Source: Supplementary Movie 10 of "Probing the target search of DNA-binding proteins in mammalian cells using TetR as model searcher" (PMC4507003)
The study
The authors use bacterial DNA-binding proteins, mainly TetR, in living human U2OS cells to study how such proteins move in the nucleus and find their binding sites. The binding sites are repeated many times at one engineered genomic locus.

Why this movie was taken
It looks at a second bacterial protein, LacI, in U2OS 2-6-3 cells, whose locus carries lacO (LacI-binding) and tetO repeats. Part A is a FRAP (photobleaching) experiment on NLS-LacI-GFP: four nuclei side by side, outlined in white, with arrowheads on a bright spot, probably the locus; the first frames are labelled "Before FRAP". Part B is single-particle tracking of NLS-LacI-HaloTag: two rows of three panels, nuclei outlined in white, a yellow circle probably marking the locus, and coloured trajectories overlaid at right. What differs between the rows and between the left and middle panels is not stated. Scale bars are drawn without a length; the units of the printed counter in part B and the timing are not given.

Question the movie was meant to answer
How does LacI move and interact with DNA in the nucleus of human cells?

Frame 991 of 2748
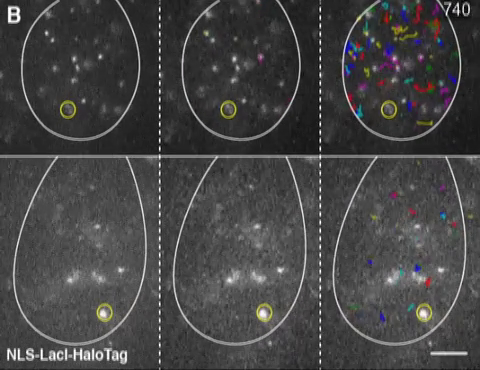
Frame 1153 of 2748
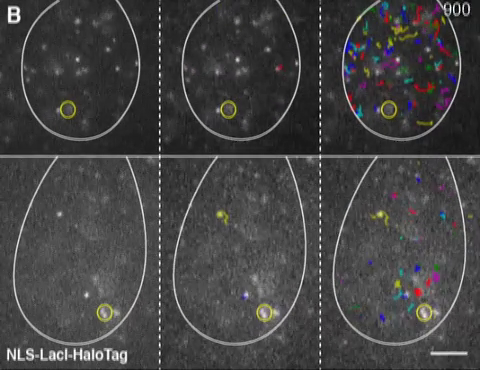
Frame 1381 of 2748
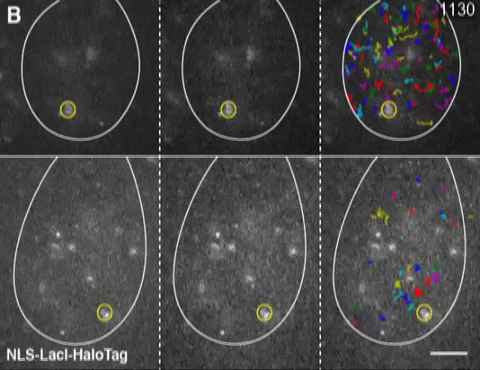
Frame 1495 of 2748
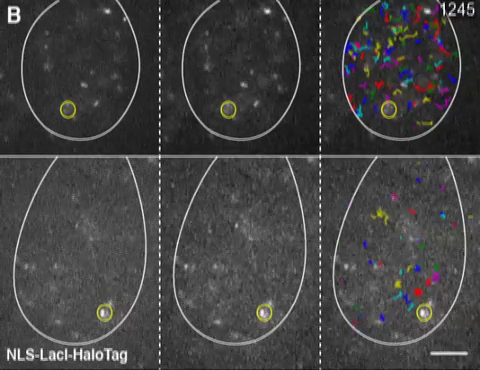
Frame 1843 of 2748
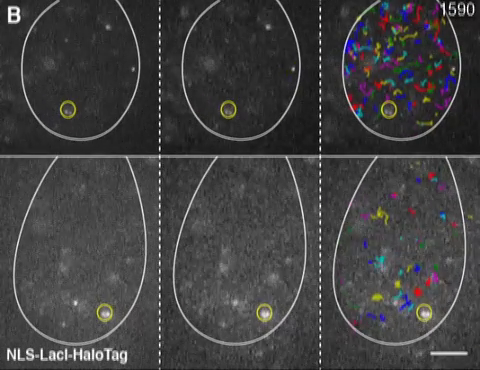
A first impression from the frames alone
Possible capture: a LacI point beside the array disappears as the array regains signal. Seen: with the array faint since counter 1140, a compact point sits just outside the circle at about 1170-1180. At 1185 the array is bright and the outside point is no longer distinct. No track links the positions. Inference: this may be a final local search step, in which a molecule pausing on flanking chromatin hops onto an operator. It is the closest thing to a target-finding event in the movie.

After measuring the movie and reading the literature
Apparent capture of LacI fits chance coincidence
A single LacI spot near the target array disappears just as the array brightens, but across two nuclei such pairings are about as common as chance predicts, and the paper's own intensity trace appears to include the brightening.

The tests that would settle this event, raw frames between counter 1180 and 1185 and a track joining the two spots, cannot be done with this movie. The test that could be done, whether array gains follow the loss of a neighbour more often than chance, came out against the capture reading.

What is seen: a compact LacI spot lies right of the lower array at 1170, 1175 and 1180. At 1185 it is absent and a bright point is inside the circle, and the array stays bright. The array was dark only at 1165-1180, not since 1140. The outside spot moved, and the new point is on the opposite side of the array, about 2.6 um away.

That distance argues against a final sliding or hopping step, since the paper estimates sliding over 250-750 bp. A fast 3D run could cover it, with about 4% probability for the fastest LacI population in about 40 ms. That timing is inferred by eye from Supplementary Fig. 36f, and 4% is rare rather than impossible.

Pairings of a gain with a vanishing neighbour are common by chance. In the lower nucleus they occur in 4 of 13 large gains (4.3 expected) and 13 of 38 gains (12.5); in the upper nucleus in 5 of 9 (4.2). Requiring the neighbour to stay for three images gives 2 of 38 (1.5 expected) and, in the upper nucleus, 3 of 18 (2.2). The detector finds the proposed event. A 30% capture fraction among the 38 gains would be found 85% of the time, a 20% fraction only 57%.

Some results point the other way. This is the only one of the 13 large lower-nucleus gains that follows a three-image neighbour. Brightness is comparable. One upper-nucleus setting gave 5 of 5 pairings (p 0.03), not repeated at the other thresholds. The pause test has little power. So frequent visible capture is unlikely in these two nuclei, but this single event is not excluded. New binding, refocusing and dye recovery also remain unseparated.

The lower trace of Supplementary Fig. 36f appears to be this array, including the gain. The passages read do not describe the outside spot. No imaged arrival of this kind appeared in the passages read of other papers.

Array losses in the lower nucleus coincide with new nearby spots (14 of 35 against 8.2), but the upper nucleus does not confirm this, so it is only a lead.

Conclusion: a real array gain, apparently already plotted, beside a disappearance that chance explains; capture is about 8% likely by judgement.

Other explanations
(a) Same molecule captured after a fast 3D run: about 8%. For: timing, brightness, the only large lower gain with a 3-image neighbour. Against: chance-level pairing, far-side landing, 4% jump probability, no track.
(b) Final sliding or hopping step from flanking chromatin: about 2%. Against: 2.6 um compared with the paper's estimated 250-750 bp sliding length, under about 0.26 um as extended DNA (inference).
(c) Blinking or axial movement of a LacI already bound: within the chance reading. For: that position was occupied earlier; diffuse blob at 1150-1160. Untestable: no axial or dye-state data.
(d) Display artefact: unlikely. No repeated images; background 78 at 1165-1185; the middle panel, a view of the same camera data, agrees.
(e) One molecule left at 1165 and returned at 1185: untestable. The spot at 1165 is already 27 px away.

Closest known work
Nearest: PMC4507003 (source, opened). It plots array occupancy for two cells, apparently including this gain, and proposes 3D-then-sliding search. Left as new: only the unproven link to an outside spot.
PMC4402528 (opened, passages): lac repressor search model in bacteria with 30-40 bp sliding; same protein, far shorter range.
PMC6765135 (opened, passages): LacI on lacO arrays in yeast; ensemble dot intensity.
PMC4454023 (opened, passages): single CREB binding and dissociation; no approach to a known array.
PMC4095940 (opened, passages): global versus local exploration; statistical.
PMC8286828: opened, keyword search without matches.
PMC5390046: abstract only.

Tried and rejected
Gain-loss pairing by circular and local shifts, several thresholds, annuli and two detectors: mostly null; exception upper nucleus 5 of 5, p 0.03 at one setting.
Pause-specific pairing: null in both nuclei, low power.
Gain with neighbour appearing: excess at single settings (18 of 38 against 12.3, p 0.01), gone with the second detector (9 of 35 against 7.7).
Drop with neighbour appearing: excess in the lower nucleus; upper nucleus 13 of 22 against 8.0 (p 0.01) at one setting but 10 of 22 (p 0.17) with the second detector.
Brightness matching: does not discriminate. Duplicate and background checks: clean. Other movies: no usable array. Raw-frame inspection and a digitised comparison with Fig. 36f: not possible here.

